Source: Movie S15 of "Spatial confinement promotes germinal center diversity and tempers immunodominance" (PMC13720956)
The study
The authors use mice lacking parts of the Gα13 signalling pathway in B cells to ask how the spatial organisation of GCs in lymph nodes affects GC B cells and their clones.

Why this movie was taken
It compares reporter-labelled cells, especially those outside GCs, with naïve lymphocytes in the same tissue. It shows an explanted popliteal lymph node from an immunised, tamoxifen-treated Arhgef1−/− mouse (Arhgef1 is a Gα13 effector) carrying Aicda-CreERT2 and the Confetti reporter; Arhgef1+/− controls are in other movies. RFP is red, YFP green, GFP cyan and CFP blue; second harmonic signal is also blue. Macrophages can appear in several channels through autofluorescence. Dye-labelled naïve lymphocytes, transferred about a day earlier, are gray. The two panels are the same recording: left without, right with the gray channel. Two-photon stack of 60 µm, every 35 s for about 117 min; clock in min:sec; scale bar 50 µm. Cells are not tracked.

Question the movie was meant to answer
How do Confetti-labelled cells compare with transferred naïve lymphocytes in size, shape and location over time?

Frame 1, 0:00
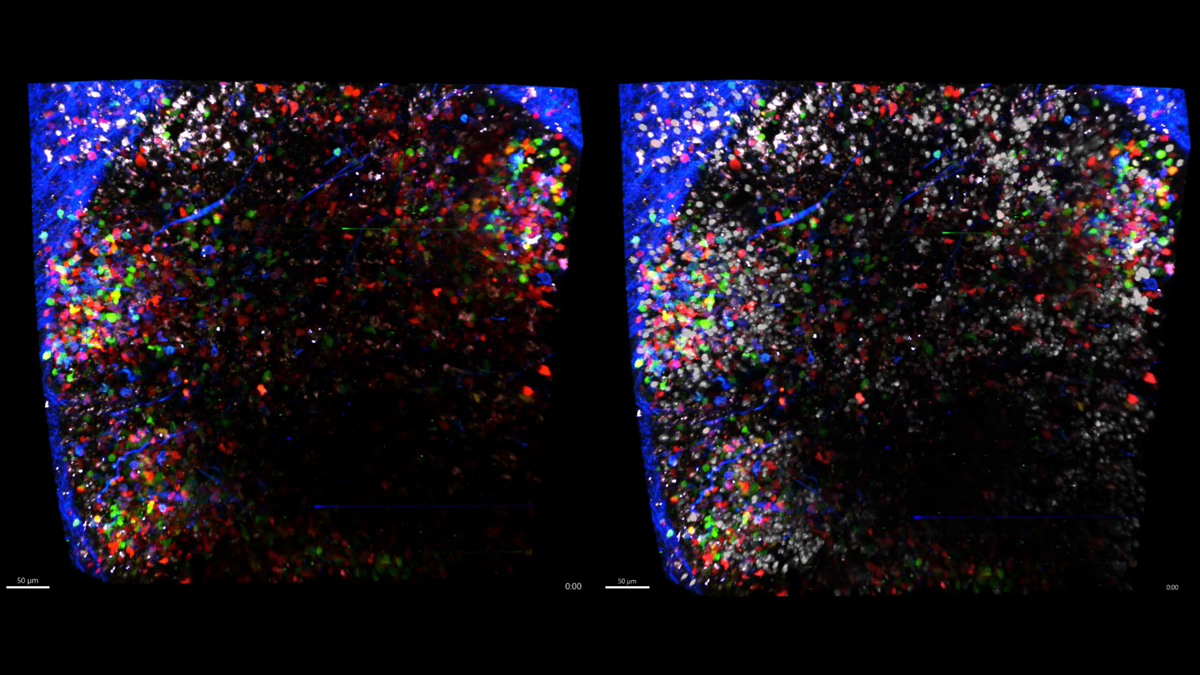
The lymph node is a B cell follicle system under a collagen capsule, in which activated B cells normally form compact germinal centers while naïve lymphocytes circulate around them. In wild-type GC B cells, known work shows that S1PR2 signals through Gα13 and Arhgef1 to activate RhoA, restraining migration and Akt signalling and so helping confine the cells. Without Arhgef1 this brake is weakened. Tamoxifen lets Aicda-driven Cre recombine Confetti in AID-expressing cells, so each cell and its descendants keep a heritable label; the transferred naïve lymphocytes serve as an internal reference for resting size and location.

At the start, Confetti cells crowd in several clusters near the capsule, but many also lie scattered through the deeper tissue, consistent with poor confinement, though this movie alone lacks the control. The clusters mix several Confetti labels, so no single clone visibly dominates. Naïve lymphocytes pack beside and among the clustered cells, probably in follicle, and the cluster edges are blurred. Most naïve cells look small and round, whereas many Confetti cells look larger and some are irregular, as expected of activated blasts. Bright multichannel cells beneath the capsule are probably autofluorescent macrophages. Motility cannot yet be judged.

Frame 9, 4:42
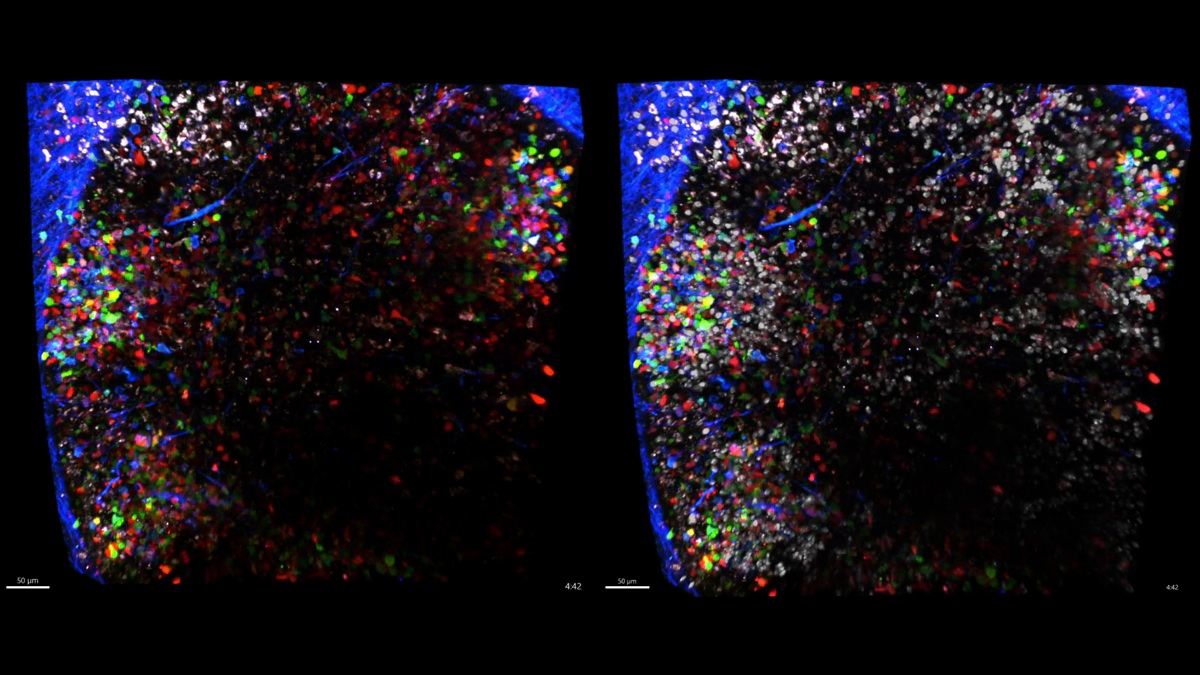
The activated B cells are crawling and changing shape, yet their clusters stay in place. Within the clusters near the capsule, the mosaic of Confetti labels reshuffles while the collagen holds nearly still, so the cells are moving past one another. One RFP cell at the border with the naïve-rich follicle is already branched at 0:00, stretches into a hook over the next two minutes, and has withdrawn into a compact body by 4:42. It stays within about a cell length, so it is probably probing between its neighbours and retracting by actomyosin contraction rather than passing through. Reduced Arhgef1–RhoA signalling need not abolish contractility, since other RhoA activators remain.

Not all labelled cells behave alike. Of two large RFP cells outside the clusters, one barely moves while the other stretches from round to spindle-shaped and advances about 15 µm; they could be plasmablasts or plasma cells, but shape alone cannot settle this. The bright multichannel cell in one cluster holds its place, strengthening the macrophage reading. Naïve lymphocytes remain smaller, mostly round and interspersed at the cluster edges. No net dispersal is evident; dimmer deep cells may reflect slight focus drift.

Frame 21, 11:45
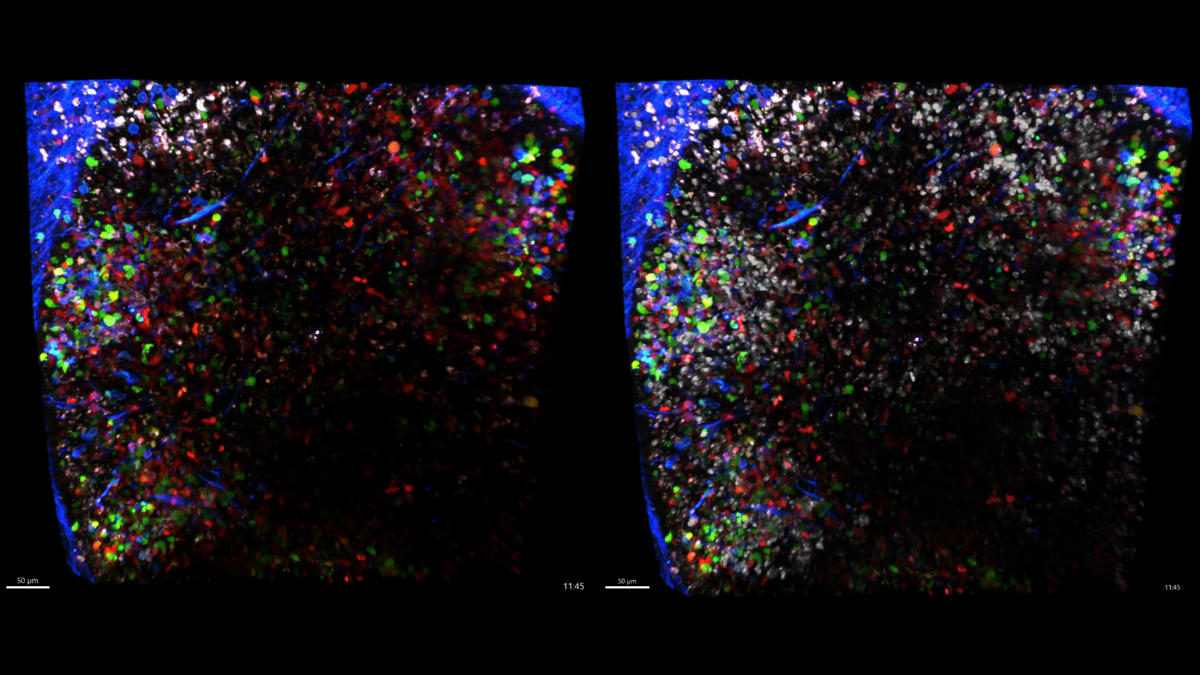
The activated B cells keep crawling within clusters that stay beside the capsule, so individual motility over these seven minutes still does not add up to visible net dispersal. Confetti labels continue to change neighbours. The RFP cell that had rounded up at the follicle border stretches out again from about 9 min, so it cycles between protrusion and retraction on the spot. A YFP cell near the follicle edge has become lobed, probably squeezing through crowded tissue. Naïve cells mostly stay small and round, but one near the same follicle edge briefly stretches, so elongation alone does not mark activation.

A large, round RFP cell enters view among naïve lymphocytes and then holds its place. At about 14 µm across, against roughly 7 µm for its neighbours, it fits an activated blast or plasmablast, though shape cannot prove which.

The two large RFP cells outside the clusters are gone by about 9:30. Both shrink away at the lateral limit of the imaged tissue, the spindle-shaped one after creeping roughly 25 µm in eight minutes, so they probably crawled out of the recorded volume. The second cell was therefore motile, and neither loss is evidence of death. The presumed macrophage fades inside its cluster instead; capsular collagen recedes at the same time, so depth drift probably explains that loss.

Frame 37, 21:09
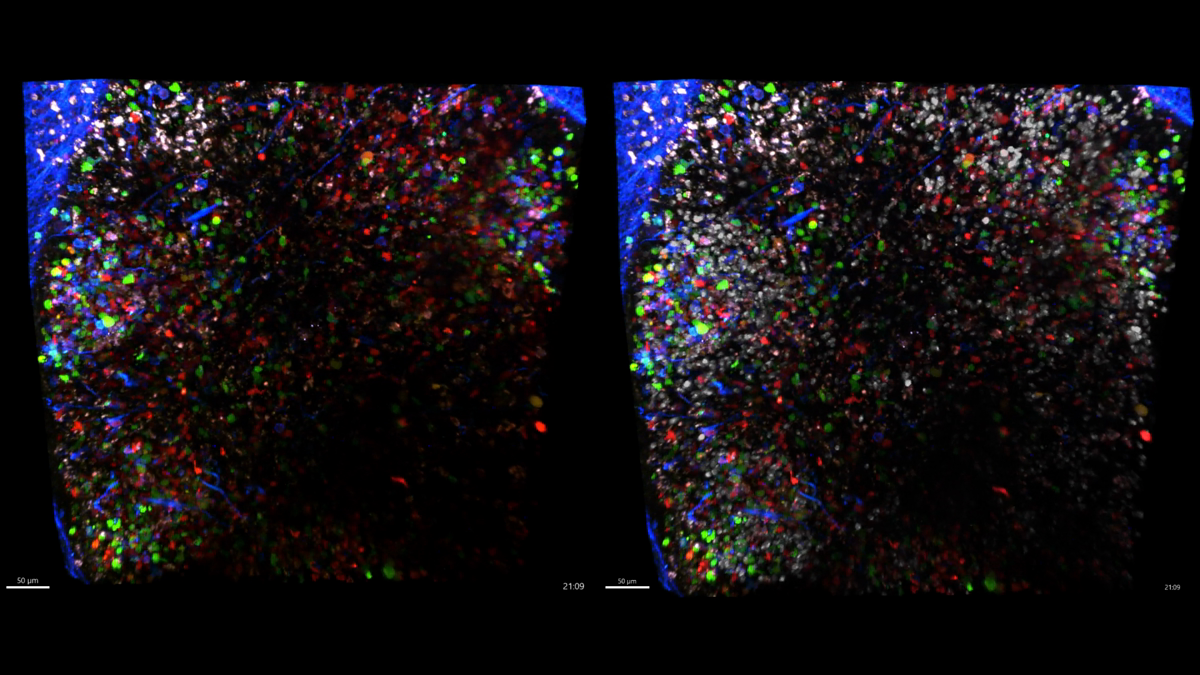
The big round RFP cell among naïve lymphocytes now moves house by squeezing, which shows how a labelled blast can travel through packed follicle. From its round body it sends out a thin process at about 12:20, the process thickens over the next two minutes until the cell is dumbbell-shaped, and by about 17 min the material has gathered into one round body at the new site. One body starts and one body ends, so this is not division; the narrow waist suggests the cell, probably including its nucleus, was drawn through a tight gap by protrusion and rear contraction. The net shift is roughly 30 µm by 21:09, a few µm per minute, while nearby collagen barely moves, still fitting a slow blast or plasmablast.

The activated B cells also keep exchanging neighbours inside clusters that remain beside the capsule. Within this turnover, one very large YFP cell stays put across all nine minutes, going from round to angular while smaller cells shuffle around it. It could be an activated blast with little motility, though division is not seen. Another RFP cell at the follicle edge repeatedly hooks, branches and stretches while also shifting about 30 µm overall.

Far from the clusters, another large RFP cell appears and then stays beside an RFP/YFP-bright cell, possibly a macrophage or a B cell carrying two recombined Confetti alleles. Naïve lymphocytes stay smaller. They look more prominent at the cluster edge, but because fibres also change, focus drift may explain this rather than mixing.

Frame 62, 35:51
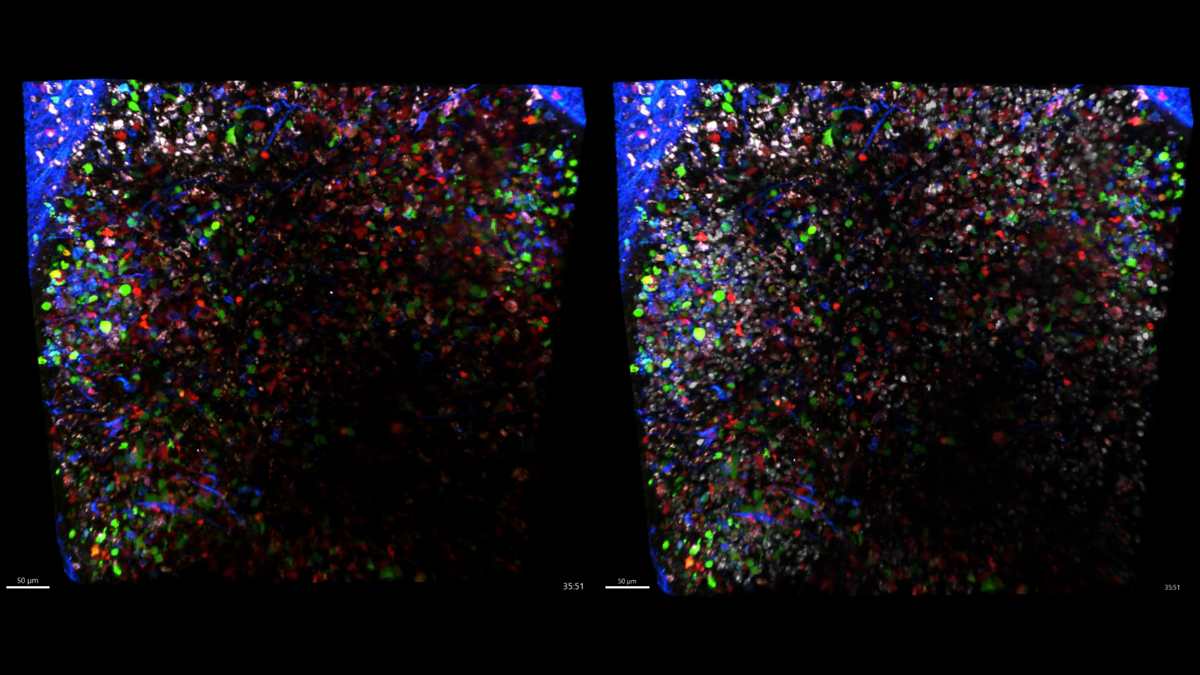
The activated B cells continue to exchange neighbours within clusters anchored beside the capsule, again without visible net dispersal. Two large YFP cells in one cluster behave differently: both keep their positions for nearly 15 minutes and round up from angular outlines, the upper one by about 26 min, reaching roughly 14 µm, nearly twice the width of nearby naïve lymphocytes. Blasts that are growing or entering mitosis could look like this, as cortical tension rounds a dividing cell, but neither divides here, so weak motility explains it equally well.

A neighbouring RFP cell goes the other way and gives the fastest travel so far. It crawls about 50 µm in six minutes, from the naïve-sparse tissue toward the cluster border, at roughly 8 µm per minute and with an irregular, changing outline. It then stops and turns, drifting back about 30 µm over the rest of the interval while it goes from compact to stretched to branched, probably probing between neighbours. A labelled cell outside the cluster can thus approach its border and turn away, so motility need not carry it inside. Rounding, fast crawling and protrusion coexist in the same Arhgef1-deficient environment.

Far from the clusters, the large RFP cell disappears and its RFP/YFP-bright neighbour fades soon after. Collagen fibres are also replaced in view, most sharply near the end, so depth drift probably explains both losses, as well as the apparent thinning of naïve cells at the follicle edge.

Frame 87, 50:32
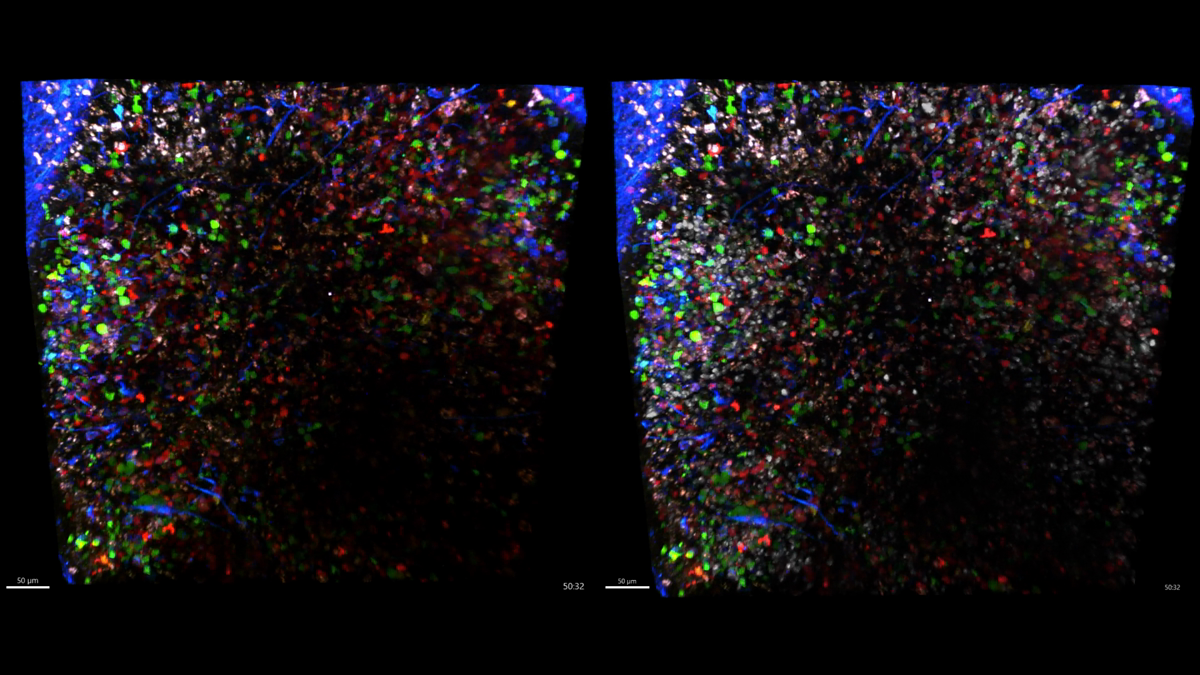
One activated B cell in the cluster beside the capsule divides, and both daughters inherit its YFP label. The upper of the two large round YFP cells, which the last note left undecided, stays round until about 38:46, lengthens within the next minute, shows a waist at its middle by 40:33, and is two touching, smaller round bodies by about 42:20. Its length grows from about 14 to 22 µm at a nearly constant 12 µm width, and its outline grows by about a quarter to a third, close to what one sphere makes when it splits into two of equal total volume. No second YFP cell arrives beside it, so cytokinesis explains this far better than a chance neighbour. The pair remains together and turns angular by 50:32, consistent with respreading as cortical tension relaxes. Its earlier rounding was therefore pre-mitotic. The other, broader YFP cell stays round and undivided, so size and rounding alone do not predict imminent division.

Near the pair, an RFP cell hooks, stretches and then fades from view. In the deeper tissue, another RFP cell creeps about 35 µm in twelve minutes, alternately compact and elongated, before disappearing, perhaps by leaving the imaged depth. Naïve lymphocytes remain smaller and intermingled, and the clusters still show no net dispersal.

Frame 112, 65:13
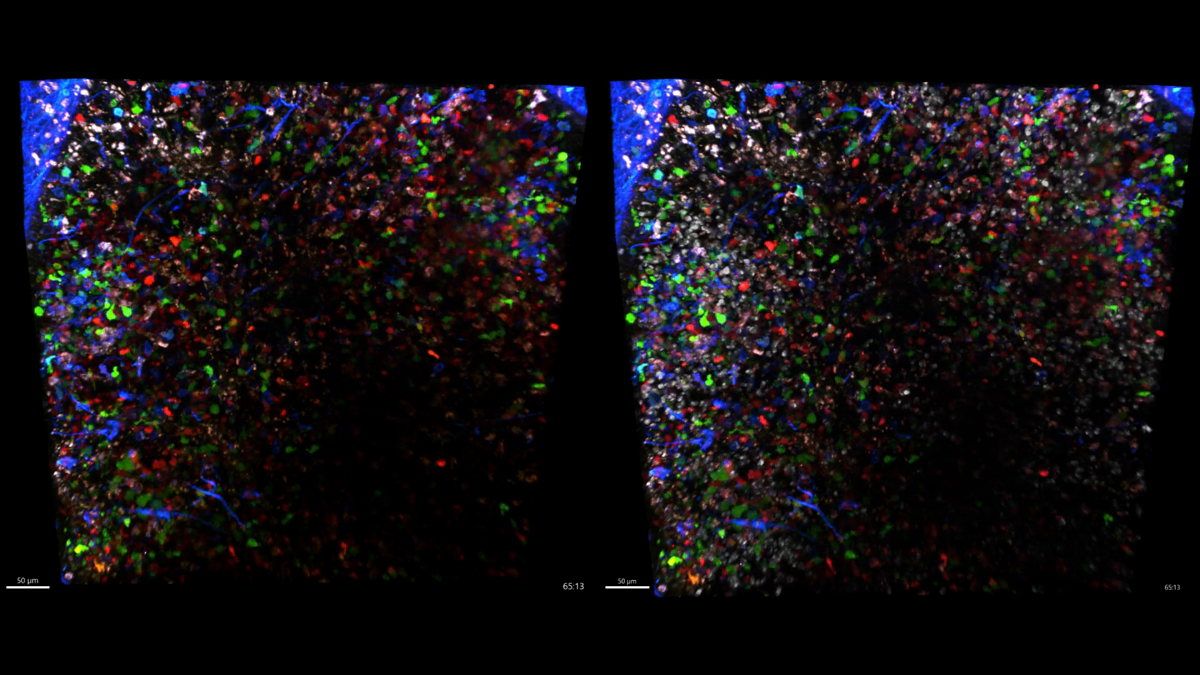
Two large RFP cells at the border with the naïve-rich follicle now meet and part, giving the clearest sign so far that labelled cells outside the cluster travel independently. They start about 28 µm apart at 50:32, converge, and touch from about 53 to 57 min, changing from compact to elongated. They then separate, reaching 50 µm or more by 65:13; most of that gap opens after 60:31, while the nearby collagen barely shifts. Both are clearly larger than surrounding naïve lymphocytes. Because they approached as two separate cells, they met by chance or attraction here rather than arising from a division in view.

Inside the cluster, the two YFP daughters can be followed for about ten minutes. They detach from each other early in the interval, become angular and lobed, and crawl while staying within about 20 µm, so sisters begin to move apart soon after division but remain neighbours. From about 60 min another YFP cell joins them, and crowding then makes identities uncertain. The other broad, round YFP cell shrinks to a smaller round body by about 57 min while a separate YFP cell crawls up beside it, and then cannot be followed; with no daughter pair seen, leaving the imaged depth is the simplest explanation. Beside the capsule, another round YFP cell hardly moves throughout. Reduced Arhgef1 signalling therefore does not impose one uniform motile behaviour, and the cluster still persists.

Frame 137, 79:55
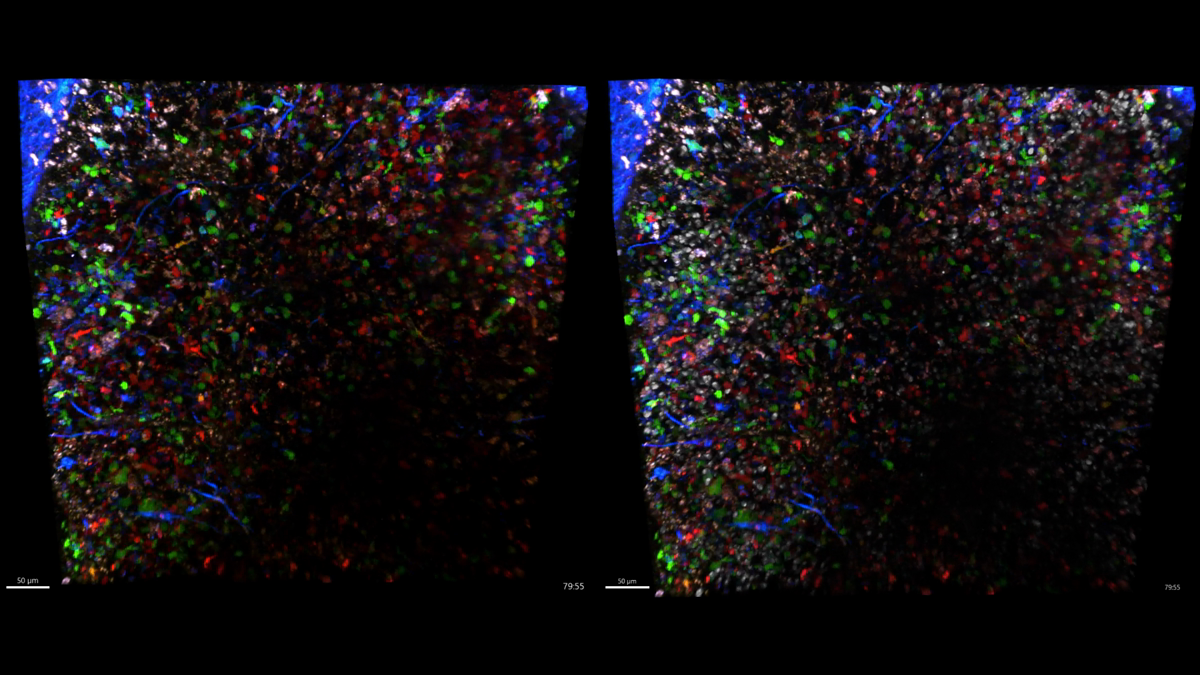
One RFP cell in the deeper tissue migrates persistently while others around it creep or stay, so labelled cells outside the cluster differ strongly in motility. It travels about 50 µm in thirteen minutes, roughly 4 µm per minute, as a narrow, polarised body heading toward the more cell-rich tissue, and is then lost. A second large RFP cell still deeper creeps about 35 µm in the same time, more rounded, before dimming; it resembles the slow, possible plasmablasts seen earlier. Of the two RFP cells that separated, one is lost by 67:34; the other creeps roughly 20 µm by 69:55, then is lost too, so neither destination is known.

Inside the cluster, the lobed YFP group stretches into narrow wedges by 67:34, then breaks up, and crowding hides whether any are the daughters. Two RFP cells, already wedge-shaped at about 70 min, become drawn out and branched from about 74 min with little net travel, probably squeezing between neighbours. The round YFP cell beside the capsule stays put. Neighbour exchange continues, but the capsular collagen in view has shrunk steadily, so the imaged depth is drifting and cluster outlines can no longer be compared safely with the start. Naïve lymphocytes remain smaller and mostly round.

Beneath the capsule, one GFP-bright cell travels about 65 µm in twelve minutes, hooked and branched, then turns back. In Confetti, GFP is nuclear and CFP membrane-bound [PMC6900974], so signal filling its processes fits either an autofluorescent phagocyte or a B cell with YFP and CFP from two recombined alleles.

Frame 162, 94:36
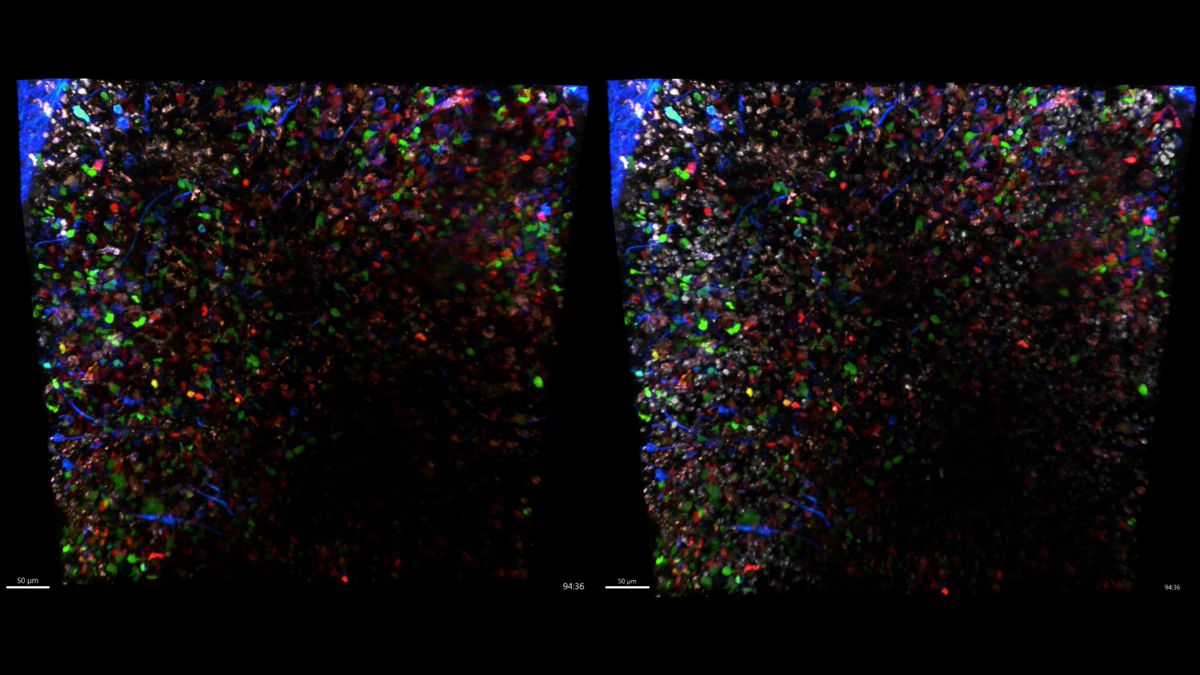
The activated B cells in the cluster region keep cycling between spread and compact shapes. Large YFP cells there are curved at 82:16, branched and angular by 86:58, and mostly rounded or lobed again by 94:36, all within the same neighbourhood. This probably reflects repeated protrusion and actomyosin retraction; crowding and turnover prevent tracing individuals, and no division is evident. The two stretched RFP cells lose their elongated outlines by about 84:37. The clusters themselves now look looser than at the start, but the capsule keeps receding and the far cluster fades in YFP, so a changing imaged depth could produce this without any cell dispersing.

Other labelled cells barely move. The round YFP cell beside the capsule keeps its place but dims from about 91 min, probably leaving the imaged depth, while a lobed YFP group stays beneath the capsule. Away from the cluster, a large YFP cell visible by 86:58 holds its place for nearly eight minutes, possibly a slow blast or plasmablast.

The GFP-bright cell beneath the capsule creeps roughly 45 µm by about 90 min, threading past bright multichannel macrophages that hold still, and then stops. This supports real migration. Its interior is brightest while its rim and processes are relatively bluer, as cytoplasmic YFP with membrane CFP would look, but autofluorescence is not excluded. Naïve lymphocytes remain smaller and intermingled.

